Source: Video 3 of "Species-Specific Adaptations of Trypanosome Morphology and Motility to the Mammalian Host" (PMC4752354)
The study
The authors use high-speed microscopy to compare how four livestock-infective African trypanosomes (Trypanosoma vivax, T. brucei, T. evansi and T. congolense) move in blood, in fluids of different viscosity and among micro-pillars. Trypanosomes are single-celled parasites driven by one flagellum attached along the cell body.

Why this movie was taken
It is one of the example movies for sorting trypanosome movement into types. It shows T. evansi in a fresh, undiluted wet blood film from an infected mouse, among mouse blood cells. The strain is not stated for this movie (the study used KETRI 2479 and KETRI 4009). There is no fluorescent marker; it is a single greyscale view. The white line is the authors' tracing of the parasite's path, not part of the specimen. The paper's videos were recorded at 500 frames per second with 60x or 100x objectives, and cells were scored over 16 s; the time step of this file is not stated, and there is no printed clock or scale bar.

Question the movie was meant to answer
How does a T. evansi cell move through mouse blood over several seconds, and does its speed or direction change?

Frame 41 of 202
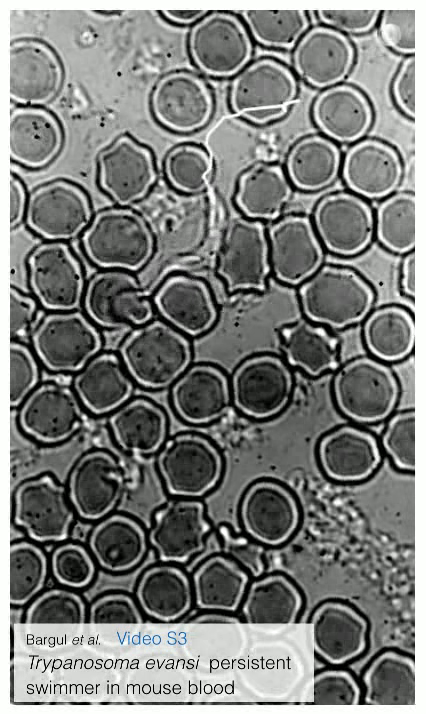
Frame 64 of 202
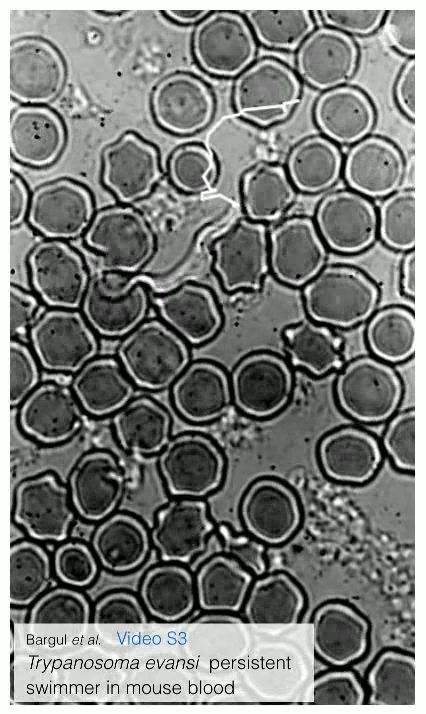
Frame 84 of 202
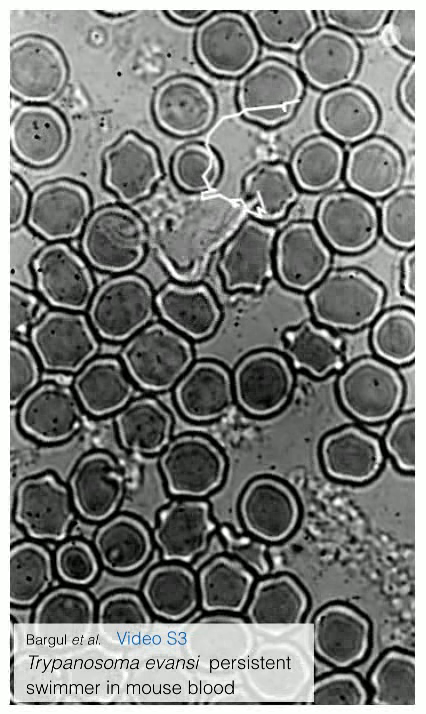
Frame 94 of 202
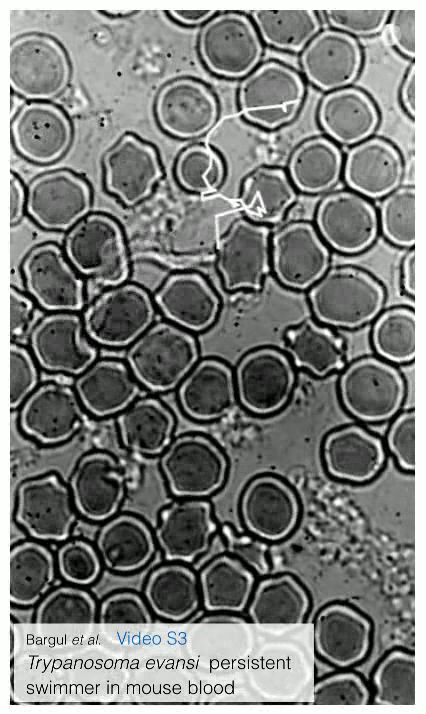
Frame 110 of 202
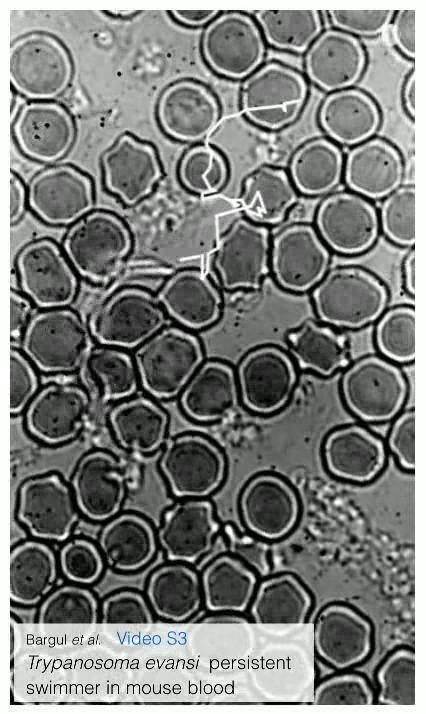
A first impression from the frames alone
Retreat, U/V-shaped folding of the front, then passage past the same barrier at a new angle. Seen: the front makes looped impressions at the junction (52-69) and withdraws (75). It folds into a tight U that dents the neighbouring cell (81), opens into a V against the upper red cell (84), and then passes along or across that cell into the seam below (86-94). The rear barely advances until the front is through. Established: T. brucei can reverse its beat, back out of tight spaces and fold its flagellum into a hook. Inference: this resembles a back-off, re-aim and retry sequence during persistent swimming, and it may be how T. evansi escapes dead ends in packed blood. Elastic recoil of a bent body is an equally open explanation, and this is a single event.

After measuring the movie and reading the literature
Parasite backs out, folds, then gets through
In one event, a blood parasite's front leaves a gap between two red cells, its rear slips back a few micrometres, its front half folds into a tight U, and it then enters the same gap from another angle; halting, backing off and setting out again was already described for related trypanosomes.

The test that would settle the cause, whether waves along the flagellum reversed, could not be run: the file has no time step, frames repeat, and T. evansi beats at about 15 Hz. What follows is one event in one cell.

A Trypanosoma evansi cell pushes its front into the junction between two mouse red cells and makes looped impressions in them (frames 50-69). The front leaves the junction (71-79), folds into a U about 3 um wide that dents a neighbour by about 1 um (80-81), opens into a V (84), and by 94 has crossed the upper red cell, pushing its edge about 3 um, into the seam between the same two cells. This is not drift or a frame artefact.

The rear does not merely wait. It approaches the junction until frame 51, then moves away from it and by 71 is wedged between two red cells behind it. Most of the early shift (51-56) is a sideways swing, so only about 1.5-2 um (56-71) counts as a retreat together with the front. Measured towards the end of the whole path, that setback is small: 7 px, against 16 and 11 px at two later points. The withdrawal and folding of the front are therefore stronger evidence than the rear.

Active beat reversal, elastic recoil from a jammed front, or both would fit. The bend moves away from the rear, as a base-to-tip wave would, but so would a bend held by a neighbouring cell.

Of three other movies, one shows something similar: in S4 a T. brucei cell retreats about 13 um after meeting red cells and leaves by another route. Of the two other T. evansi movies, neither does: in S12 the cell dents a red cell and slides past, and S19 was only sampled. Retreat is not an obligatory response.

The source paper does not discuss this encounter in the text read, but reports beat reversal and tip reorientation in another T. evansi cell (Fig 6E) and says that readily triggered backward movement helps T. brucei and T. evansi probe narrow spaces. The nearest paper, PMC5570225, describes halting, beat reversal and a new path in T. brucei and postulates escape from dead ends. PMC3499580 proposed reversal as a way to avoid trapping.

Verdict: a clear single example of a known kind of behaviour. The sequence is seen; beat reversal is slightly favoured but untested; deliberate re-aiming is untested.

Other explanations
1. Passive recoil or straightening, with ordinary tip-to-base beating: about 35%. For: the first and largest rear shift (51-56) is a sideways swing while the front is still in the junction; red cells are visibly squeezed and recoil; the setback is not unusual towards the path's end. Against: front and rear then move away from the junction together (56-71).
2. Ordinary rotation and swing of the rear seen in 2D: about 10%. The paper warns that one posterior point fluctuates, and a check shows other setbacks of 11-16 px. Against: it does not explain the withdrawal and U of the front.
3. Purposeful re-aiming: untestable from one event.
4. Drift, splice or tracing artefact: rejected, except for the trace at 80-86.

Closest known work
Nearest: PMC5570225 (opened by passages). T. brucei in the tsetse fly was 'repeatedly halted, and reversed the flagellar beat in order to change direction and move forward along a new path', called characteristic also of bloodstream forms under mechanical hindrance and postulated to allow escape from dead ends; cells backed out of narrow folds; mesocyclic cells make sharp U-turns. Same: halt, back-off, new path and proposed function. Differs: species, obstacles, and beat reversal was seen there but not here.
PMC3499580 (opened by passages): bloodstream T. brucei in narrow pillars or collagen reverse the beat, 'avoiding getting trapped'.
PMC6759355 (opened by passages): T. carassii changes direction on collision, swims backwards, and pins itself between cells to whip round.
PMC4752354 (source, opened): as above.
Left as new: only this one T. evansi example with a U fold and a second entry into the same red-cell seam.

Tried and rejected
Automatic path extraction: usable to about frame 98; later points are less sure because red-cell halos mimic the line, so the later setbacks in a check are approximate. Darkest-pixel rim finding failed at several frames; the kymograph was used. Hough diameters inconsistent; S12 scale bar not reliably read. Wave direction: not decidable in S3 or S4. Earlier figures of 4 um retreat along the junction axis and 6 um in total include the sideways swing, so the claim is narrowed to 1.5-2 um. Time step unknown: if 202 frames covered 16 s, frames 51-86 would last nearly 3 s within about 7 um and meet the paper's own tumbling definition, so the clip is probably shorter or the label was not applied strictly (inference).

